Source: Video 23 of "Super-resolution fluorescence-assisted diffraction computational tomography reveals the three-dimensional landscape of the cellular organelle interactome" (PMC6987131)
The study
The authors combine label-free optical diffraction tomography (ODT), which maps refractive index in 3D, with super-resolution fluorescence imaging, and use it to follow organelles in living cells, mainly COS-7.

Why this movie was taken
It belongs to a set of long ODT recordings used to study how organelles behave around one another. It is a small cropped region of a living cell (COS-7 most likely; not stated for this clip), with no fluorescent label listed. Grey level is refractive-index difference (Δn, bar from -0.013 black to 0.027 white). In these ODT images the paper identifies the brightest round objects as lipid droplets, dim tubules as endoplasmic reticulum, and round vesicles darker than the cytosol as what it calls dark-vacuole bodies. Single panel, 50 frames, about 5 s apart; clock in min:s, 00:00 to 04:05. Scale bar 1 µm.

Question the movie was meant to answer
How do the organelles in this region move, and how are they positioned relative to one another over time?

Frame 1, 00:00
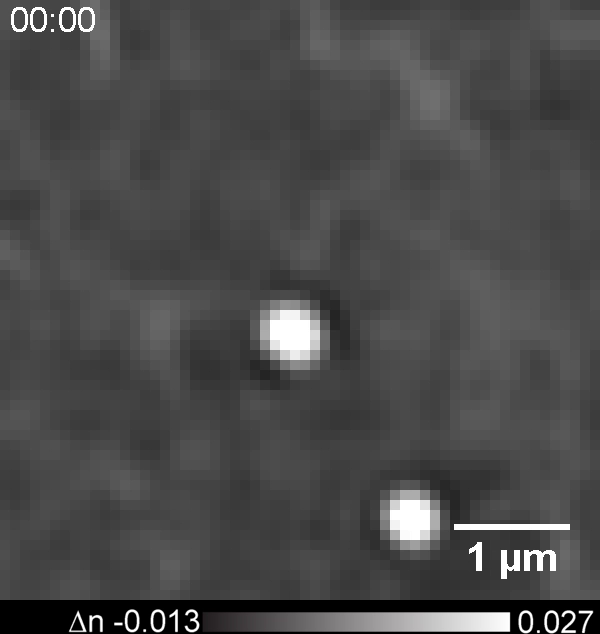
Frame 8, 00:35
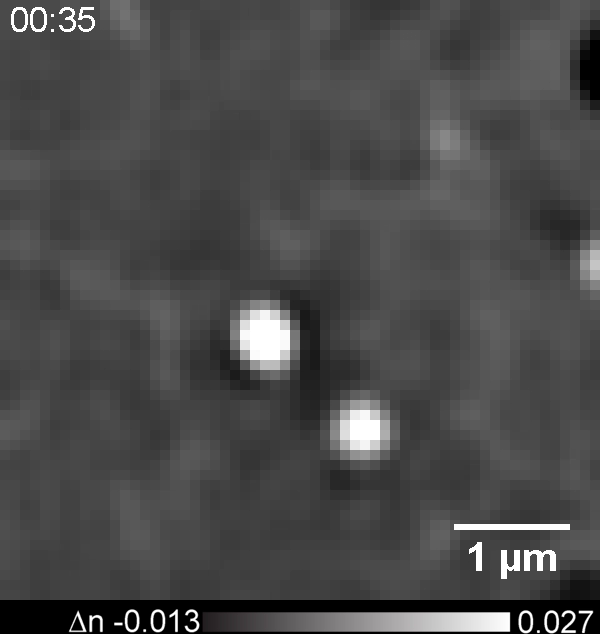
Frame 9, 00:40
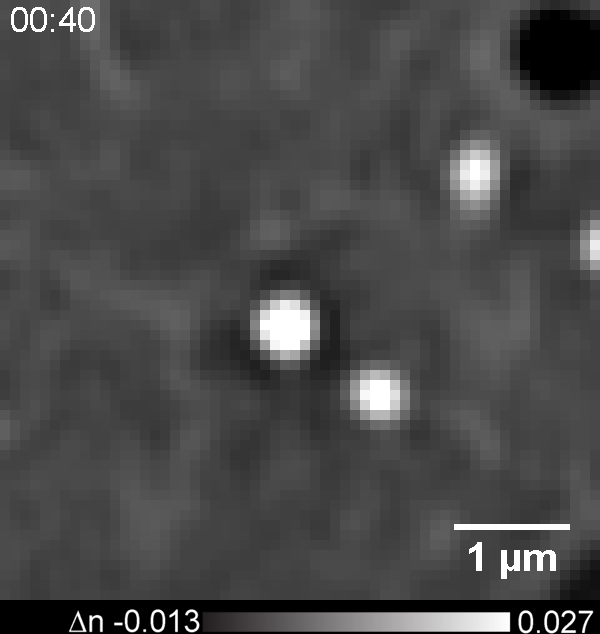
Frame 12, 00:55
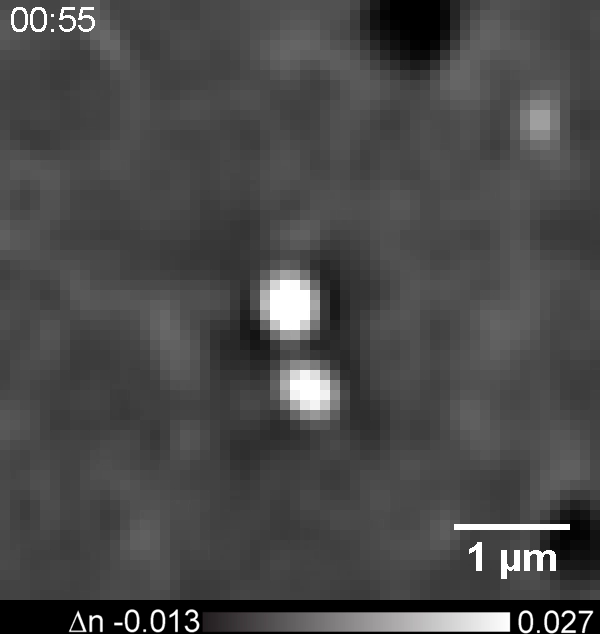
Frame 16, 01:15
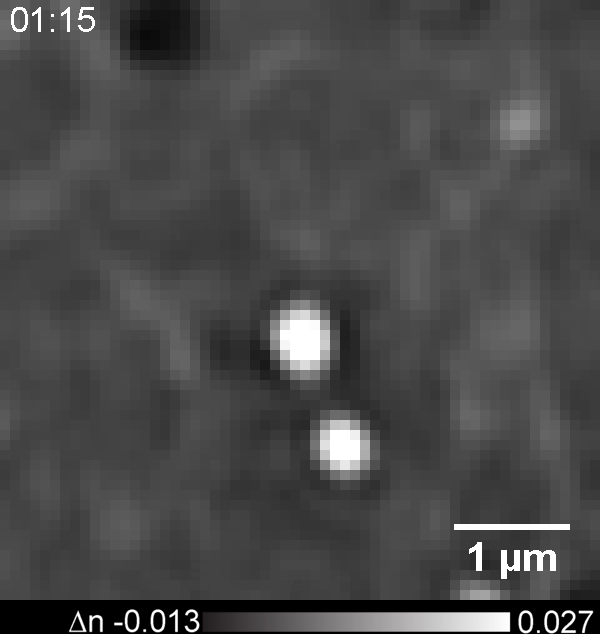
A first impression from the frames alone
The dark-vacuole body takes over the spot where the larger droplet had been parked, and the droplet settles beside it. Seen: the larger droplet hovers within a few tenths of a micrometre of one place from 00:00 to 01:35. After the vacuole body arrives, its centre at 01:45 lies within roughly 0.1 µm of the droplet's 01:35 centre. It stays near there until about 02:10, while the droplet sits about 0.7 µm to one side. The notes describe docking and pivoting but not this exchange of place. Inference: both organelles may park at the same cytoplasmic node, such as a microtubule crossing, an ER junction or an open pocket in the meshwork. The vacuole body may instead have simply pushed the droplet off its site. A preferred parking site would explain why the run stops there without needing a droplet-specific tether.

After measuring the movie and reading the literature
Vacuole rams a fat droplet, briefly takes its place
In one event, a dark vacuole runs straight at a nearly stationary fat droplet, the droplet ends about 0.8 micrometre aside, and the vacuole sits where it had been for about half a minute, which fits an ordinary collision better than a shared parking spot.

What cannot be tested comes first: the movie has no microtubule or ER label, one plane, 5 s frames and one docking, so neither a parking node nor contact force can be shown directly.

The positional claim holds for that one event. For 95 s the larger lipid droplet wanders 0.14 µm rms (maximum 0.24 µm) around one place. A dark-vacuole body (DB) runs in from the upper left; at 01:45 its centre is 0.11 µm from where the droplet was at 01:35. In 7 of 7 frames to 02:15 it stays within the droplet's own range, while the droplet sits 0.7-1.0 µm away. Drift is too small to cause this.

The stay is short. From 02:20, 22 of 22 DB positions lie 0.29-0.62 µm off the site, nearer an ER-like streak that was present before it came.

A collision is the better reading (about 75%). One leg of the approach points within 0.04 µm of the droplet's centre. When they first touch, the droplet has moved nearly along the line of centres. It then moves 0.70 µm in 5 s, more than any of its 19 earlier steps (maximum 0.41 µm), and stays at a centre distance of about 0.74 µm. A body stopping near contact often ends near the other's old position: rough models give 7% (line) or 2% (disc) within 0.11 µm, and 26% or 10% within 0.24 µm.

Some measurements go the other way. The first 0.23 µm displacement is within the droplet's usual range; the large step is oblique to the DB's heading; the next leg of the approach misses the centre by 0.27 µm. The DB halts abruptly and more tightly at the site than later (0.11 against 0.20 µm rms), and the streak moves about 0.15 µm with it, so ER coupling may contribute.

Elsewhere, a screen that recovers the main event found vacuoles at earlier bright-body sites at about the random rate in Videos 25 and 27, slightly above it at longer lags in Video 27. This is a weak test. A sustained contact in Video 27 showed no clear takeover.

The source paper shows this event in Fig. 5k as a collision of a DB with an ER-droplet contact; its panels skip 01:45-02:15, and the passages I read do not mention an exchange of place. Pausing at microtubule intersections (PMC5482975) and organelle stirring by motile endosomes (PMC4895713) are known. What remains is a small geometric detail of a reported collision. A shared node is not excluded; I give it about 10%.

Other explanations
(1) Shared parking node: microtubule crossing, ER junction or pocket (about 12%). For: droplet stays 95 s; the DB's run ends there abruptly and tightly; a uniform-disc null gives 2% within 0.11 µm and 10% within 0.24 µm; ER-like streaks flank the place. Against: 30 s occupancy, then 22 of 22 frames outside the droplet's range; no excess at earlier bright-body sites in Videos 25 and 27. Decisive tests (labels, many stops) not possible here.
(2) ER-bound arrangement (about 8% as sole cause, and compatible with collision): the authors say the DB and droplet attach to different sides of one ER tubule. The ER-like streak is present at x = 163-167 px before the DB arrives, shifts right with it at frames 22-28 and returns as the DB moves left, so the DB, streak and droplet may move as a unit. The stronger contrast beside the DB may be partly reconstruction halo.
(3) Tethered pulling or active exchange (about 3%). Against: the droplet first moves away along the line of centres.
(4) Drift or tracking artefact (about 2%): shifts of 0.1-0.2 µm cannot make 0.7-0.9 µm displacements.
A common microtubule track would look the same as (1) or the collision.

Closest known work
Nearest: PMC6987131 (opened): the same event, reported as collision and complex formation. What is left as new is only the measured co-location of the DB's stop with the droplet's former site, for 7 frames of one event.
PMC5482975 (opened, passages): endolysosomes pause at tight microtubule intersections and circumvent steric obstacles, citing Bálint 2013. Same: nodes as stopping points, obstacles. Differs: microtubules imaged, mean pauses about 6 s, no second organelle displaced.
PMC4895713 (opened, passages): early-endosome motility in Ustilago drives active diffusion of peroxisomes and helps distribute lipid droplets; microtubules also drive peroxisome motion in COS-7. Same: moving vesicles set other organelles moving. Differs: ensemble data, no resolved collision.
PMC8316374 (not opened, abstract): SNX19 tethers endolysosomes to ER and lowers motility; not about shared sites.

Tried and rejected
Drift: too small. Automated screen for a vacuole centre within 0.25 µm of a bright body's position 1-5 frames earlier: it recovers the main event (frames 22, 23, 24, 26 at lag 5: 4 of 34 detections), but gives 0-1 hits of 103-109 detections in Video 25 (random-site rate 4-5%) and 1-7 of 203-208 in Video 27 (0.5-3.5%; random 1.9-2.4%). At lags 3 and 5 the Video 27 rate is slightly above random (2.4 v 2.1%, 3.4 v 2.4%), which runs mildly against my reading. Detections mix droplets, lysosomes and dark shadows, are not independent, and most vacuoles there hardly move, so this is a weak test. Video 27 frames 109-124 by eye: a droplet moves around the vacuole's rim, with no clear takeover. The DB-droplet midpoint as a fixed anchor: mostly 0.3-0.7 µm from the site, so not anchored there. The streak as a fixed landmark: it shifts about 0.15 µm, so it is not fixed.

